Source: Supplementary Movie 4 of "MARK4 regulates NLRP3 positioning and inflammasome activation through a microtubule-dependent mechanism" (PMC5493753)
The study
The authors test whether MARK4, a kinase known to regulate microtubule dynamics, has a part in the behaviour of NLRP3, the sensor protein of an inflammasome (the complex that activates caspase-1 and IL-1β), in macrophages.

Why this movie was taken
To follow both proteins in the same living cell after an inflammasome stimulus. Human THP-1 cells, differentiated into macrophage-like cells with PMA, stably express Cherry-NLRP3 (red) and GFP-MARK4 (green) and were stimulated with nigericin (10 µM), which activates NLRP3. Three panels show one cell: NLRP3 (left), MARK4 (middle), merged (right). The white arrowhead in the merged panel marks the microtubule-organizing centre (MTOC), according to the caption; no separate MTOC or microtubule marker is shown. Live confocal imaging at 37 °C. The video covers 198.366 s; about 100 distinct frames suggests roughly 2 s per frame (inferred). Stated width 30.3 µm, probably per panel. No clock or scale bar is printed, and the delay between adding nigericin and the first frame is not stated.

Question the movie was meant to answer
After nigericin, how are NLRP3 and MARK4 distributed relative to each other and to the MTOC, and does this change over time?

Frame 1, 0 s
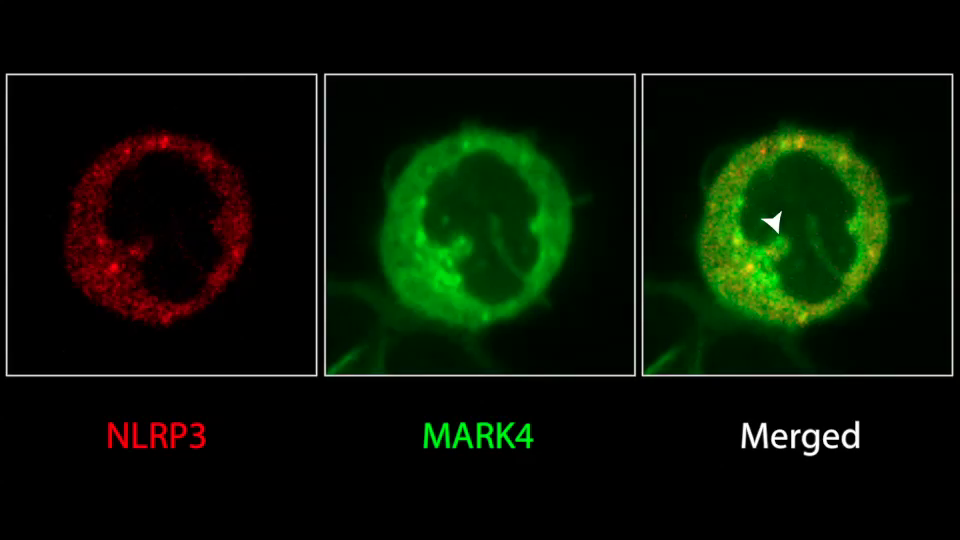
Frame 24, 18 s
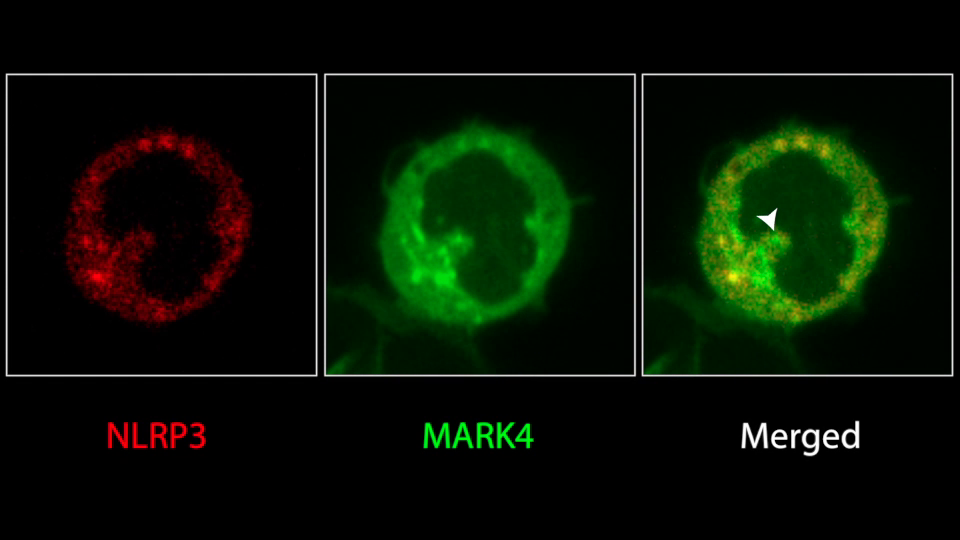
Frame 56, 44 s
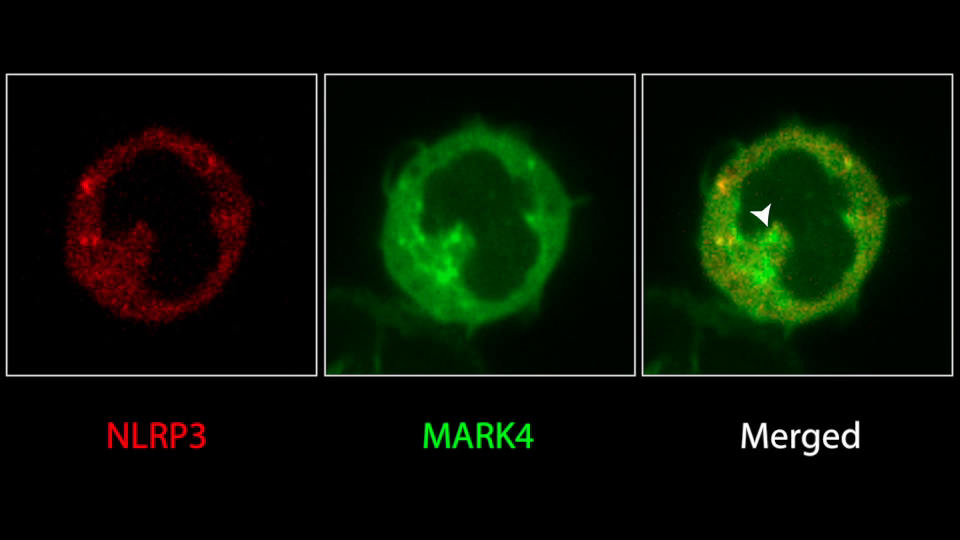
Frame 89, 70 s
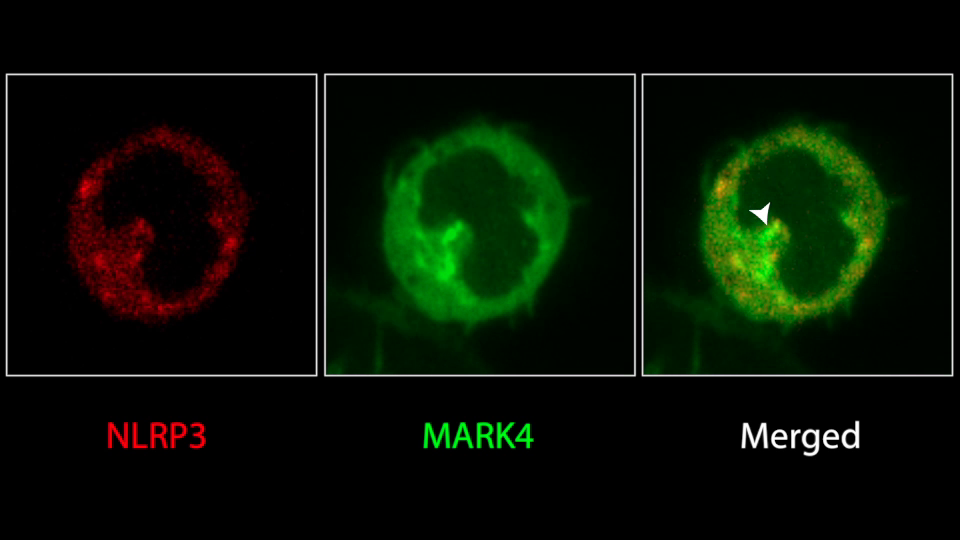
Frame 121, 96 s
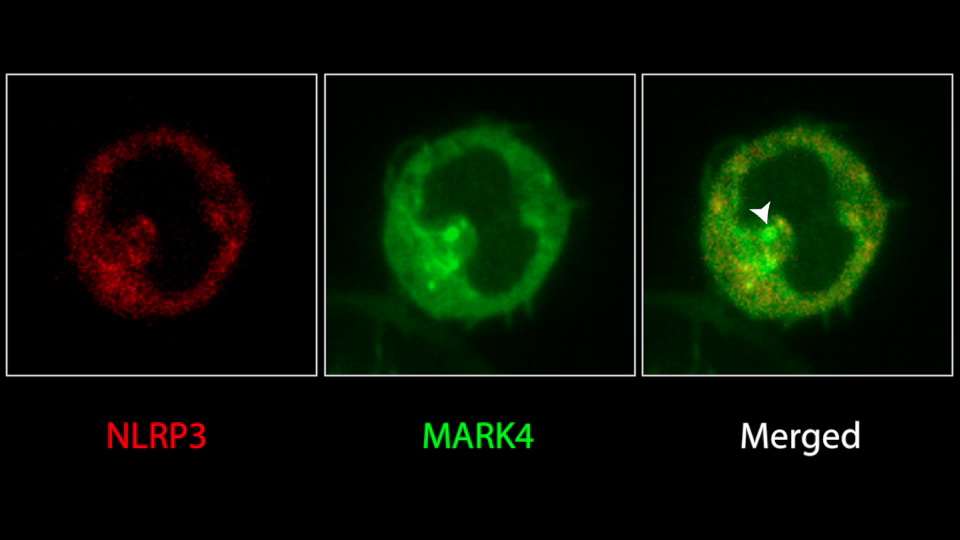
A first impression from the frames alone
NLRP3 and MARK4 travel together in a pause-and-run pattern around the cell rim, not inward. A double-positive focus is seen at the rim at 22 s, displaced along it at 28-34 s, and displaced again at 44 s. The notes give runs of 0.5-1 µm/s separated by a pause. Both signals shift together, which suggests one carrier holding both proteins. Known motor speeds fit, but the path circles the nucleus and does not approach the MTOC. Inference: these may be vesicles or endosomes patrolling peripheral microtubules, or plus-end-directed cargo, so co-transport need not mean delivery to the MTOC. The first step could be two foci exchanging brightness.

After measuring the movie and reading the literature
Paired protein spots jump along the cell edge
In one stimulated immune cell, spots carrying both the inflammasome sensor NLRP3 and the kinase MARK4 shifted along the cell edge in two bursts of about 3 and 4.5 micrometres without nearing the marked centre, although whether one spot made both moves cannot be shown.

Cells move vesicles and protein clusters in bursts: a run, a stop, another run. The first reader saw a spot with both NLRP3 and MARK4 do this along the rim of a nigericin-treated macrophage. The paper uses this movie to show the two proteins moving to the microtubule centre, so direction matters.

First, what failed or could not be done. No microtubule, actin or centrosome marker is present, so cause and motor direction are untested. No other movie opened shows MARK4 over time. Automatic tracking was no better than shuffled frames. Everything below rests on two events in one cell.

Images are 2 s apart. A bright paired spot sits at the top of the cell until 26 s. One frame later it is 2.2 µm further clockwise; it goes on about a micrometre, settles back slightly and stops. From 40 to 48 s a paired spot takes four steps of 0.46-0.77 µm/s and stops. Both colours move together in both events, and colour changes along the rim are correlated at zero lag only or nearly so.

Two corrections are needed. A dimmer paired spot already sat where the first jump lands. I still favour movement, because the MARK4-rich colour ratio and most of the brightness appear at the new place and the spot overshoots, but no frame catches it between. And brightness halves at 36 s in both colours, so the second runner may be the dim resident or a split-off part. 'One carrier pausing and running' is not shown.

The 40-48 s run is the strongest moving streak in the combined rim kymograph, only modestly above chance (p about 0.04). The test recovers just 9 of 40 injected runs of that strength. A smaller p in the far sector came from a window chosen afterwards and is not relied on.

Direction: with four placements of the centre, none gives a net approach above about 0.1 µm from 26 to 52 s, and two give a retreat of about a micrometre. But the centre lies near the middle of the cell, so any rim path keeps its distance, and curved microtubules could still lead inward. Over the movie paired spots were on average nearer the centre later (7.0 to 5.9 µm), which favours the authors, though that measure is unsafe.

The paper already shows NLRP3 pausing, running and reversing and paired spots away from the centre in fixed cells. Its model draws only inward arrows, and its figure of this cell tracks no spot. What remains new is small: in one cell, two paired displacements followed the rim. Labelled tracks and many cells would settle it.

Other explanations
1. Two foci exchanging brightness (first event). For: pre-existing focus at the landing site, no intermediate frame. Against: first focus vanishes, the MARK4-rich ratio appears at the new site, and the spot overshoots to (190,77) before settling. 30% for the first event; about 10% for 40-48 s.
2. Different carriers in the two events, by fission or exit from the plane at 36 s. For: flux halves in both colours in one frame. About 65%.
3. Actin-comet propulsion of endosomes: reported for nigericin-treated NLRP3-positive endosomes in HeLa (PMC9810532). No actin marker here. About 10-15%.
4. Channel bleed-through. Against: green/red ratio differs between foci, and the bright late MARK4 spot in the pocket has no matching red spot. Under 5%.
5. Cell drift or focus change. Against: 0.3 px or less up to 40 s, and the pattern is local. A focus change was not measured separately. Under 5%.
6. Inward transport hidden by geometry. Microtubules can curve round the nucleus, the movie appears to show one plane, and the MTOC lies near the middle of the cell, so a rim path keeps its distance almost by definition. Cannot be excluded; the main limit on any claim about direction.

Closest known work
Nearest: PMC5493753 (the source; passages and figures opened): same pauses, runs, reversals and pairing with MARK4; left as new is only that 2 paired displacements in its own Movie 4 follow the rim without approaching the marked MTOC. PMC9810532 (passages opened): nigericin-treated HeLa, NLRP3-positive early endosomes propelled by actin comets; no MARK4 tracking in passages read. PMC13226650 (passages opened): NLRP3 in THP-1 recruited to vesicular structures that traffic to and collapse at the MTOC by 25 min, and more mobile MTOC-distal specks; no MARK4 co-tracking in passages read. PMC9402428 (abstract opening only): NLRP3 on dispersed trans-Golgi puncta. PMC10662051 (abstract opening only): opposing motors give runs, pauses and reversals.

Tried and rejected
Automatic tracking of paired foci: shuffled frames gave as many or more 'runs' (14.4 against 6; 2.3 against 1, 0.34 against 0 and 0.09 against 0), and the 40-48 s run was not found; so no run frequency or direction bias is claimed, and the 2 events are hand-selected from the first reader's window. Runs it did list at the rim went both ways, mostly with little change in MTOC distance, but are no better than chance. Sector test: my first report called the 0-85 degree sector named in advance; it was not, it was picked after the kymograph, and the claim is withdrawn. Ridge test: low power at the observed amplitude (9 of 40). Green leading red as a sign of sequential exposure: offsets while parked were as large, dropped. Mean distance of paired foci to the MTOC fell from 7.0 to 5.9 µm over the movie; this runs in favour of the authors' inward reading, though late image shift, bleaching and changing detection make it unsafe. Possible split at 112-122 s on the lower rim: by eye only. Knock-down edge kymograph failed twice.

